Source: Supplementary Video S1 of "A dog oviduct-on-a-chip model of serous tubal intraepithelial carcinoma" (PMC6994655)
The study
The authors grow dog oviductal epithelial cells on a porous membrane in a two-compartment microfluidic chip and edit the p53 gene in them with CRISPR-Cas9. The native oviduct epithelium has ciliated and secretory cells.

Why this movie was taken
It documents the cell preparation step, before the cells are put in the chip and before any gene editing. Oviducts of adult domestic dogs, obtained after routine spaying, were infused with a dissociation enzyme for 1 h and flushed. All the isolated cells were cultured overnight in a 6-well plate at 38.5 °C, 5% CO2. The movie is live video after the initial 24 h of culture. The image is greyscale and looks like transmitted light, with no fluorescent marker mentioned. The first and last frames differ in field and apparent magnification, so the file may join several clips. Many frames are repeats. Frame interval, magnification and scale are not given, and no clock or scale bar is visible in the two frames seen.

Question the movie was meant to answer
What do the isolated oviductal cells look like after their first day in culture, and what, if anything, moves?

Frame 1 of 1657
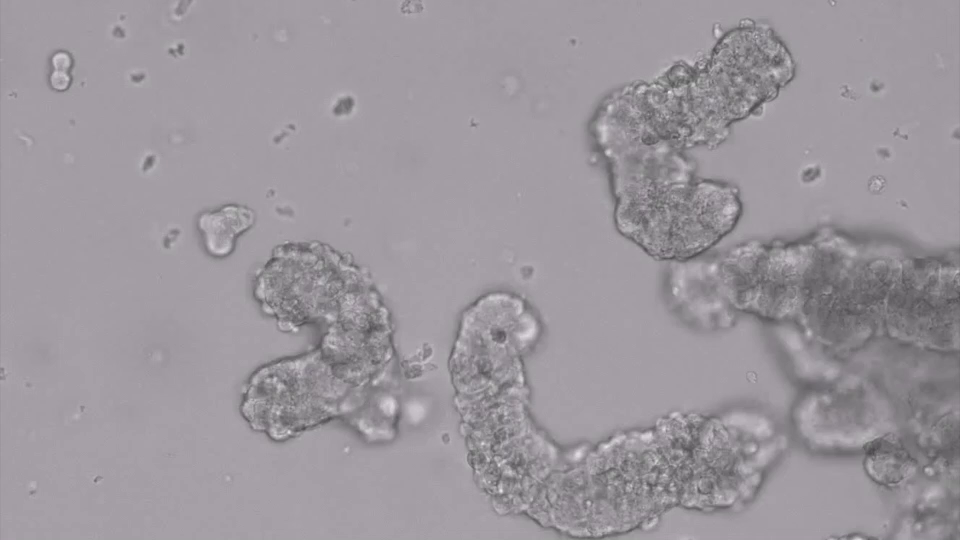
The dog oviduct is lined by a single-layered epithelium in which ciliated cells beat to move fluid, gametes and embryos, and secretory cells release the fluid that nourishes them. The cells are joined side by side, with cilia facing the lumen. Enzyme infusion was meant to free this lining from the oviduct wall, and the movie asks what survives a day in culture and whether anything still moves, before any chip seeding or p53 editing.

The epithelium has come away mostly as multicellular pieces: thick, bent cords and clumps hold many cells together, so the enzyme probably cut attachment to the wall more fully than cell-to-cell junctions, although some stroma could still be inside them. Their shapes probably reflect stripped mucosal folds, or sheets that curled up once free of their support; in other species, oviduct explants of epithelial and stromal cells organise into everted, motile vesicles with active cilia outside (PMC5489612). Rounded cells bulge along their edges, and no spread, flattened cells surround them, so outgrowth onto the plastic has not visibly begun here. Parts of the larger pieces lie out of focus, which shows they are three-dimensional.

Between them lie a rounded pair, which could be a dividing cell or two adhering cells, a small three-lobed cluster, and small dark bodies, probably blood cells or fragments. Cilia cannot be resolved in this still; beating would have to show as motion in later frames.

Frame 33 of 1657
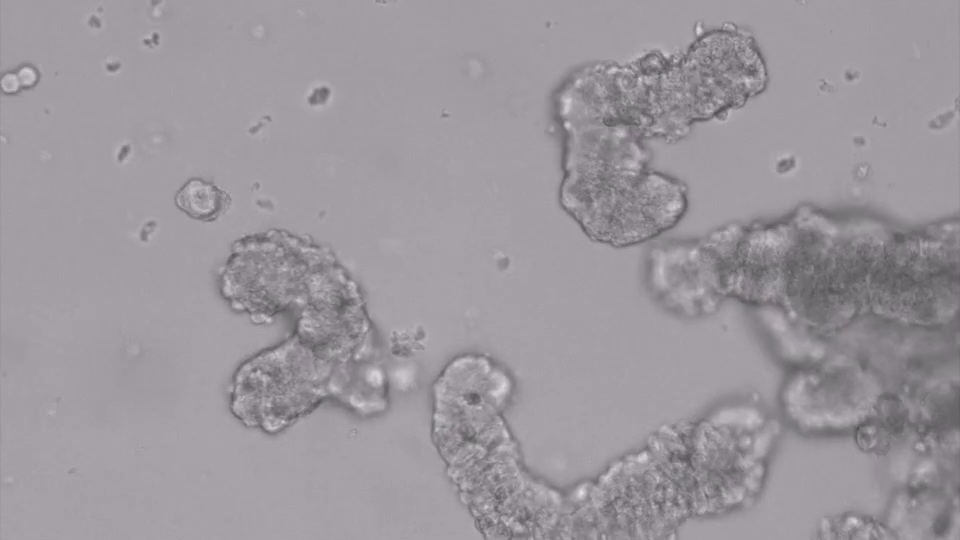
The epithelial pieces are free of the plastic and turning in the medium, most simply because ciliated cells survived isolation and are still beating. In the intact oviduct, fixed cells use that beat to push fluid past themselves; on a loose fragment the same force moves the fragment.

The rounded pair swings progressively clockwise from upright to nearly level, the three-lobed cluster turns to show a round profile, and the small cluster beside the large mass tumbles through several outlines. These changes look like reorientation of whole clusters rather than cells remodelling. The long bent cord pivots, one arm sinking away from its neighbours, and the C-shaped piece rotates slightly, while the large mass barely moves relative to the others.

The dark bodies keep their arrangement, apart from a late shift of the whole field, and the pieces move differently from one another, which argues against a single medium current. Local currents stirred by neighbours could still turn some of them, including the pair. Individual cilia remain unresolved.

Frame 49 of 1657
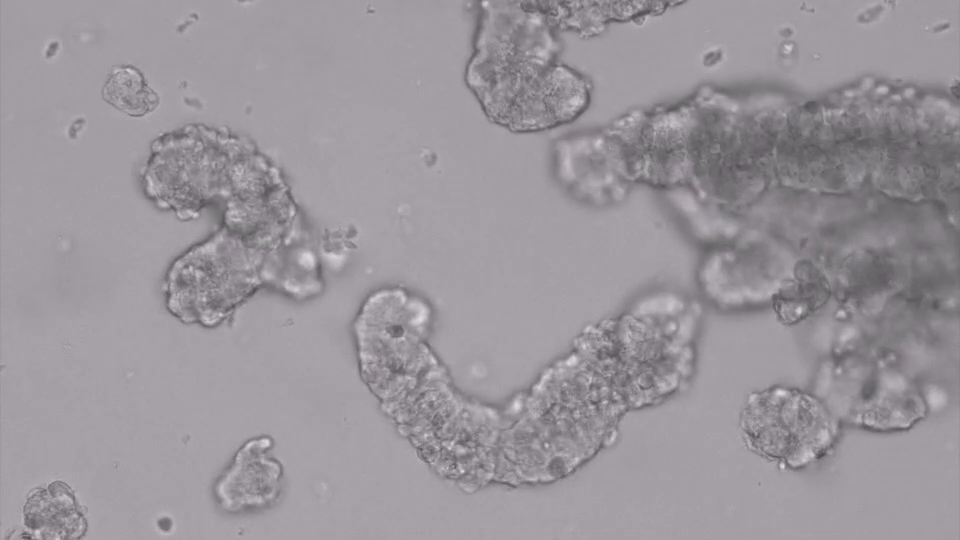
The epithelial pieces keep turning as whole bodies, which strengthens the case that surviving ciliated cells are driving them. The whole field slides together because the stage is moved, so the dark bodies, which hold their arrangement, serve as the reference. Against them, the long bent cord pivots, its free arm sinking while the opposite end stays near its place. Its bend and span hardly change, so it turns rigidly rather than contracting. The three-lobed cluster swings from a round to an elongated profile, and the small cluster against the large mass tumbles in place, as short pieces with uneven ciliary cover probably would. The large mass also shifts slightly, so it is not fully anchored.

As the large mass comes into fuller view, cross-striations line both sides of a midline and its border is scalloped. This suggests tall epithelial cells still packed side by side, perhaps as a folded sheet. A rounded cell ball nearby is probably another fragment that closed on itself.

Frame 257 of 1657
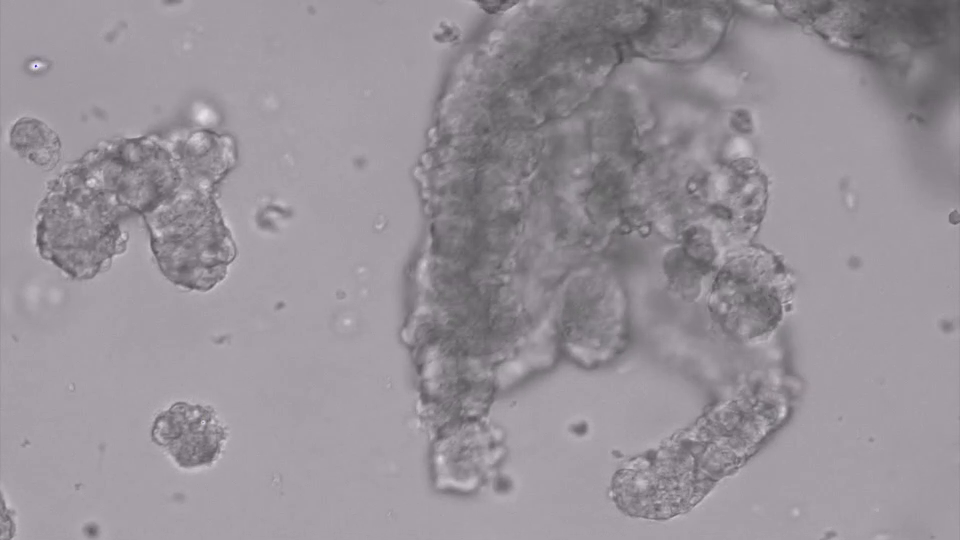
The epithelium now behaves as a set of free rotors, even at its largest scale. The large mass, almost still until now, turns steadily through most of a quarter turn, its free tip swinging round while its striated walls keep their form. Its side lobes come round with it, and the round cell ball beside it turns by nearly the same angle, so that ball is probably attached or caught against it rather than fully separate.

The C-shaped piece and the long cord turn in the same counterclockwise sense, the C-shaped piece by about seventy degrees, close to the mass, and the cord by about ninety. The small dark bodies resting between them hold their places, so neither the field nor all of the medium is rotating. Surviving cilia spread over each surface probably supply much of the torque, yet the shared direction and similar rates mean that flow in the medium, including currents from neighbouring pieces, may contribute more than I allowed.

The cord's far arm passes out of focus near the mass, so its shorter look is probably tilt and overlap rather than contraction. The smaller clusters tumble without shedding cells, so their adhesions hold. In sharp views one of them carries fine, short projections along one side, a first candidate for a ciliary border, although no strokes are resolved.

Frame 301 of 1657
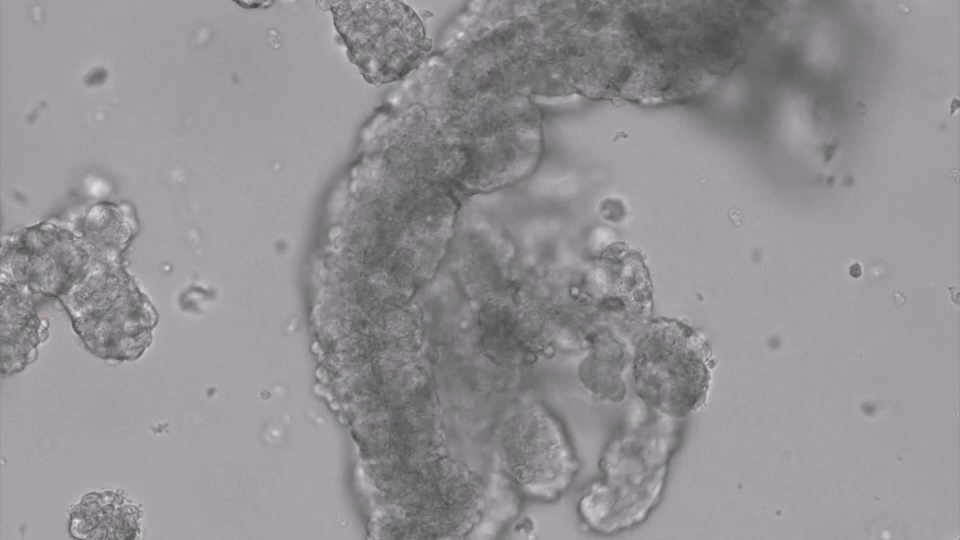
The epithelial pieces keep rotating after the stage shift has mostly ended, so a surviving motile layer still seems to be supplying force. Measured against the scattered dark bodies, the large mass turns roughly another twenty degrees counterclockwise: its scalloped wall leans over while its inner lobes swing along with it. The round cell ball keeps its place close to the centre of that turn but spins there in the same sense and at a similar rate. A piece merely resting beside the mass need not turn in step with it, so this favours attachment near the pivot without proving it.

The long cord's free end swings toward the mass as its upper end passes under the ball and out of focus. Its shortening is therefore best read as tilt and overlap. The C-shaped piece turns far less, and the three-lobed cluster tumbles nearly in place. Such unequal rates suggest that each piece's own ciliary cover, shape and drag matter, even if stirred medium contributes.

The mass's cross-striations give way to a more mosaic texture, probably because roll or refocusing shows its packed cells more nearly face-on. Beating cilia are still not resolved.

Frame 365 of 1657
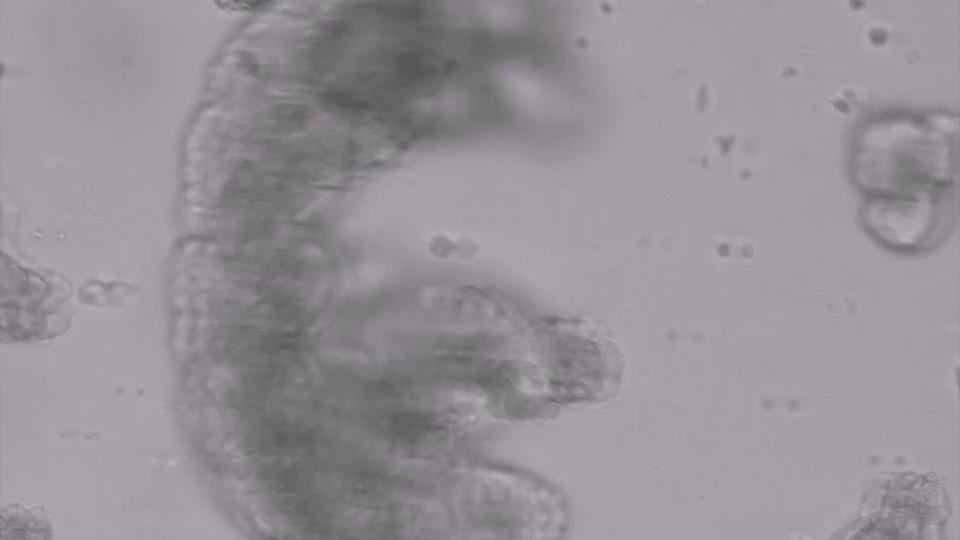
The large epithelial mass keeps turning as one rigid piece, roughly another thirty degrees counterclockwise around the cell ball. Its inner lobe and lower lobe sweep through similar angles and stay nearly the same distance from the ball, and the ball turns in place with them, so the cells remain mechanically coupled. This strengthens the reading of the ball as an attached pivot, though a firmly caught ball could look the same. The turn is steady, as continuous ciliary beating would produce. The C-shaped piece also turns counterclockwise, but only about half as far, so the pieces no longer share one rate.

A lone round cell inside the mass's curve travels round with it, either tethered or entrained in the fluid it stirs. The scattered bodies farther out do not circulate and probably rest on the plastic. The cord's free arm progressively foreshortens to a bright, out-of-focus end beneath the ball, then disappears, so it most likely tips out of plane rather than contracting.

The final sideways jump, streaking and doubled cells come from stage movement, not ciliary beating; it brings further rounded, multicellular pieces into view.

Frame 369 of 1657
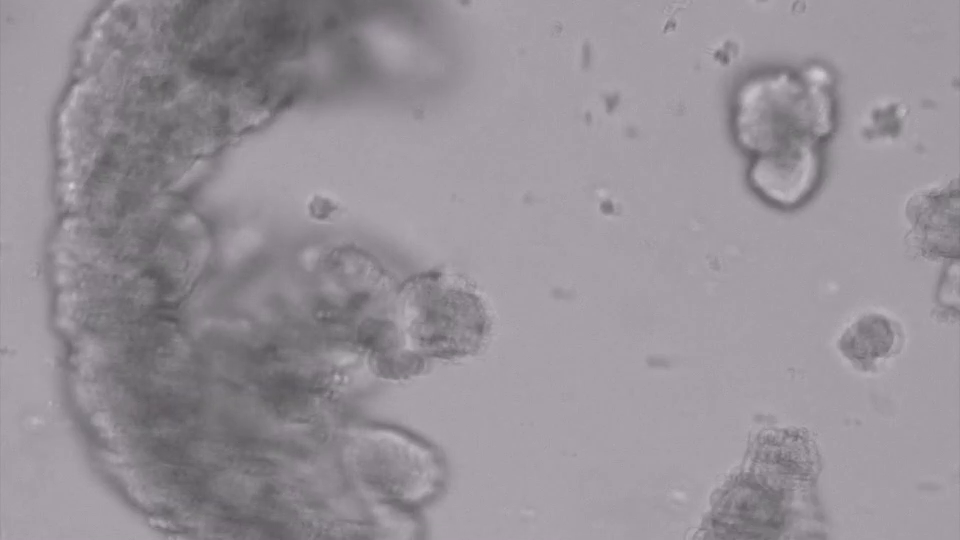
The epithelial pieces show no clear rotation of their own over these few frames. The large mass, the cell ball, the lone cell in its curve and the separate small clusters all shift together as the stage comes to rest. This pause in visible turning probably reflects the very short interval rather than cilia stopping.

As the blur eases, the tissue's organisation becomes clearer. The mass's outer wall is an unbroken, scalloped rim of tightly packed cells, so its junctions have held through enzyme and a day in culture. The free face of the cell ball and the tip of a newly visible piece carry a fine, short fringe. This could be a ciliary border on exposed apical surfaces, which would fit beating-driven rotation, but streaking left from the stage movement could produce or exaggerate it, and no strokes are resolved. A smoother, bright lobed cluster shows no such fringe, perhaps because it has few ciliated cells or lies at a different focus.

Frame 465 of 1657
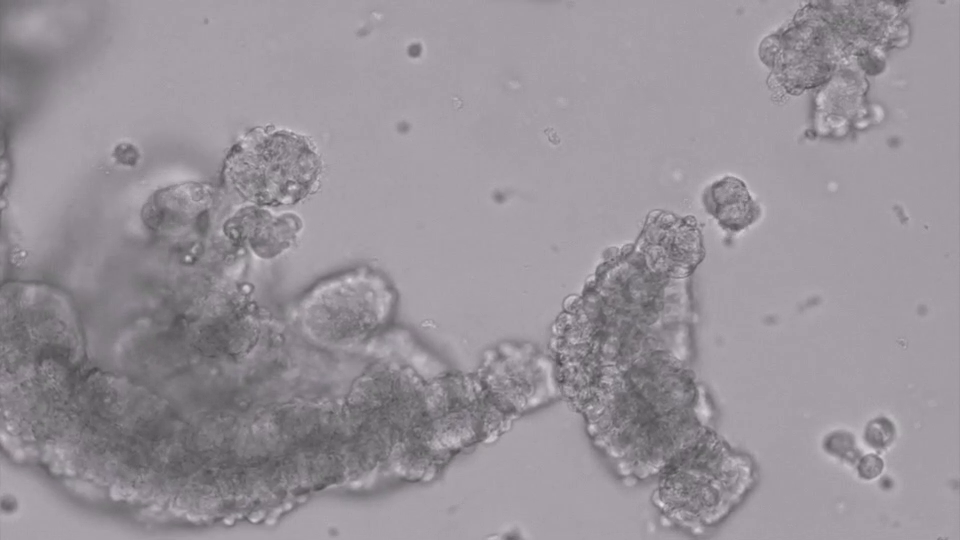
The epithelial fragments are now meeting one another, and motion appears to pass between them. The large mass keeps turning steadily counterclockwise, about 45 degrees in all; its lower lobe holds a constant distance from the cell ball, whose centre is nearly fixed, which strengthens the pivot reading. Its free arm sweeps up until it touches, or at least overlaps, the crescent-shaped piece beside it. The crescent had barely turned, but once the gap closes it tips about ten degrees clockwise and its tip swings toward a small tumbling cluster. Opposite rotation is what a push against its near side would give, although flow squeezed between the two could contribute. Neither piece visibly deforms or sheds cells, so the junctions carry the load.

Sharp views separate two kinds of border. The crescent's near side resolves into small round bulges, either cells or blebs. The ball's free face still carries fine, short projections outside its outline with no streaking, so they are probably real and may be cilia. Their beating is not resolved, and remains inferred from the sustained turning.

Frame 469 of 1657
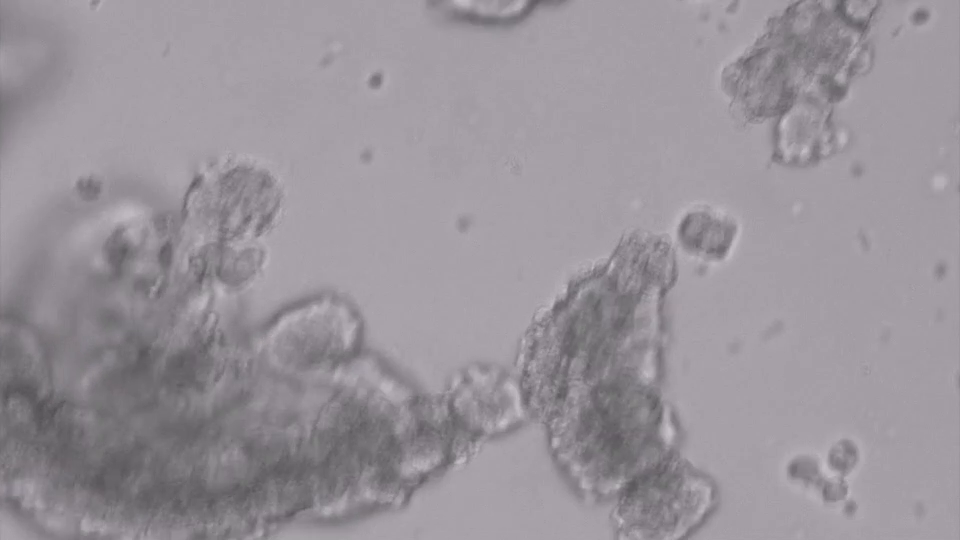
The epithelial pieces change little over these four frames, and their contact holds. The large mass's free arm still meets, or overlaps, the crescent-shaped piece, and no gap opens as the stage moves and shifts the field. Measured against the dark bodies, the arm edges only slightly farther along its counterclockwise path, while the crescent's tip and the small tumbling cluster move a little the other way, toward the open medium. These small displacements fit continued pushing or stirring by the mass, but the field is too smeared to separate the two. The persistent contact does not show adhesion, because a stalled arm pressed against its neighbour would look the same.

Stage streaking now makes even the crescent's bulging border look hairy, so a ciliary fringe cannot be judged in this view; the projections on the cell ball rest on the sharp views just before. Another rounded piece comes into view at the edge.

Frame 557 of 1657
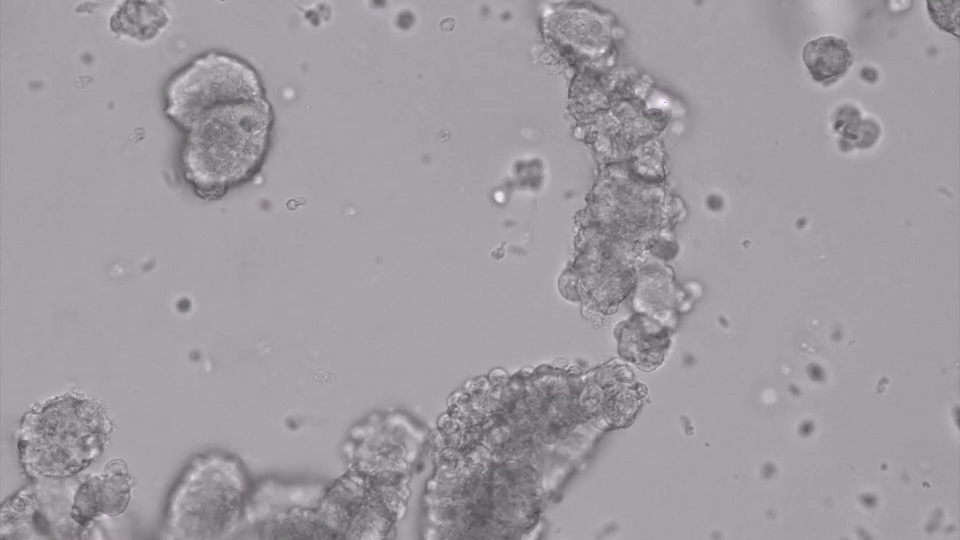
The epithelial fragments now turn next to one another like meshed gears, in opposite senses. Against the resting dark bodies, the large mass keeps sweeping its arm counterclockwise along the crescent, while the crescent tips strongly clockwise and its tip carries the small tumbling cluster into the stacked piece. This continues to fit a push at the contact. The stacked piece also turns counterclockwise, but at a steady rate that began before the cluster reached it, so its own cilia or local flow probably drives it. A smooth two-lobed piece with no visible contact swings counterclockwise through most of a quarter turn, so collisions are not needed for rotation.

The cell ball's centre stays nearly fixed while the ball turns counterclockwise in step with the mass, as an attached pivot would. A fine fringe persists on its outer face in sharp views with little stage motion: it may be cilia, although no strokes are resolved. The fragments turn and touch without breaking up, so cell junctions still hold.

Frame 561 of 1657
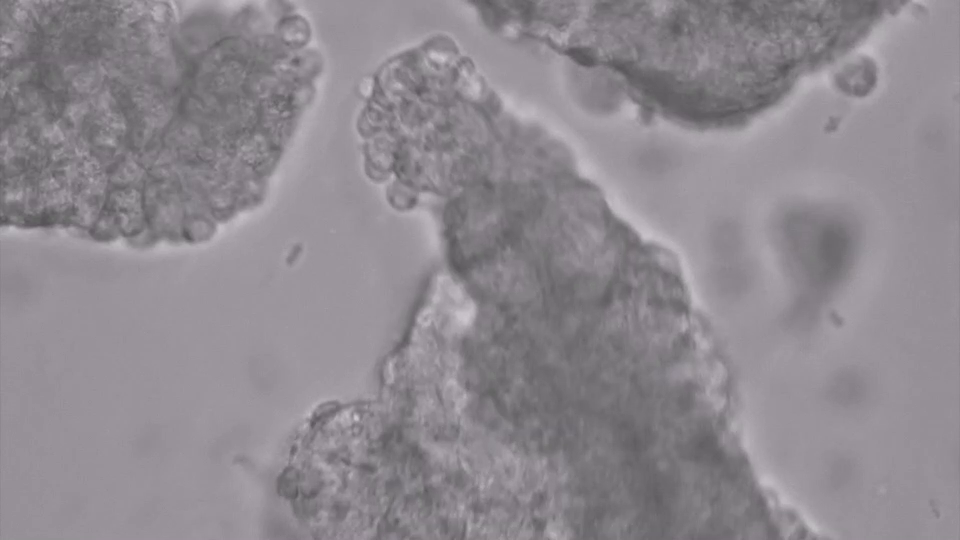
The movie cuts to a higher magnification, so the sudden change is not growth or fusion. The broad, tapering piece now in view is probably the same large mass seen closer: its arm ends in a knob of round cells, its outer flank is scalloped, and a pale band joins it to a rounded side lobe on the same side as before. If so, it turned further, unseen, across the cut. The earlier contacts cannot be followed through it, though the beaded neighbour at the tip could be the crescent. Over the few frames after the cut, no piece visibly turns or slides past its neighbours. That interval is too short to say whether their cilia are active.

The closer view shows how the cells are held together. Tightly clustered round cells form the tip, while the flank has a smoother, continuous border and the interior is dense, with rounded lobes lying over one another. This is probably a folded sheet seen through several cell layers, perhaps a mucosal fold that came away whole. The round cells bulging at the tip and along the neighbouring piece may be loosening at exposed edges, or may simply be the rounded ends of still-attached cells. Fine streaks near the flank could be tall cells seen side-on; no ciliary strokes are resolved.

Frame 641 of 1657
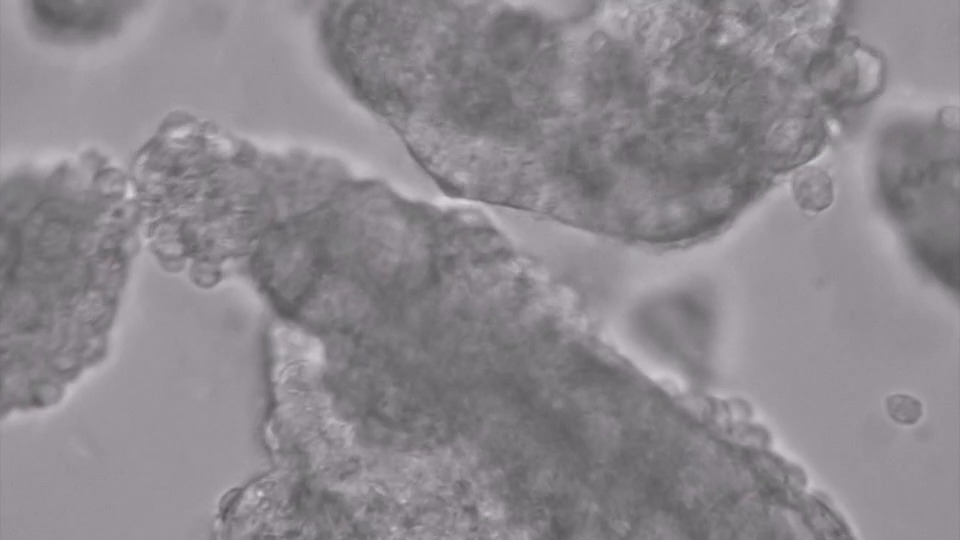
The epithelial pieces in this closer view are also motile, so their stillness after the cut reflected only the very short interval. The tapering piece turns counterclockwise at a fairly even rate, roughly twenty degrees in all, and its outline hardly changes. Its tip crosses the gap to the neighbouring piece and stays against it. That neighbour then tilts the same way, as a push on its near corner could make it do, though its own cilia or local flow could also turn it.

A third, rounded piece closes on the tapering piece's flank until their borders nearly touch or overlap, then seems to roll along it, opening a wedge on the far side. Its near face is smooth and taut beside the bulging tip cells, perhaps an intact basal or apical surface. Fine striations inside this border could be tall cells or cilia, but no strokes are resolved. The crowded tip cells stay attached through contact, so their junctions still hold.

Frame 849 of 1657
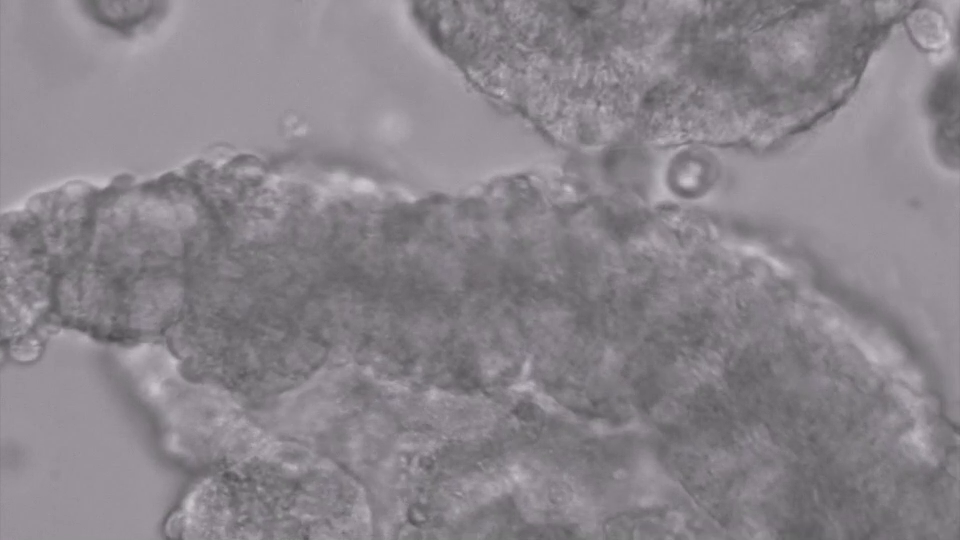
The tapering piece keeps turning counterclockwise, by roughly another thirty degrees, so this large fragment is still being driven, probably by surviving cilia plus flow stirred by its neighbours. Its flank levels out slowly at first, then more quickly late in the interval. The tip and the neighbouring piece shift together in the same direction until the neighbour leaves view, which fits pushing or adhesion at their contact.

The row of rounded cells on the flank travels with the piece and stays in place, so these cells are still held there. Late in the turn, striations run inward from this border, as tall epithelial cells seen side-on would, and a rounded lobe and a crease emerge on the far side, suggesting that the folded sheet also rolls.

The rounded piece first turns the opposite way, about fifteen degrees clockwise, with its smooth border close to the flank, as the meshed fragments did before; it then draws away, opening the gap. An out-of-focus dark body is drawn into that gap, probably by local flow, and a refractile round cell appears there later; it could have been shed or drifted in. Ciliary strokes remain unresolved.

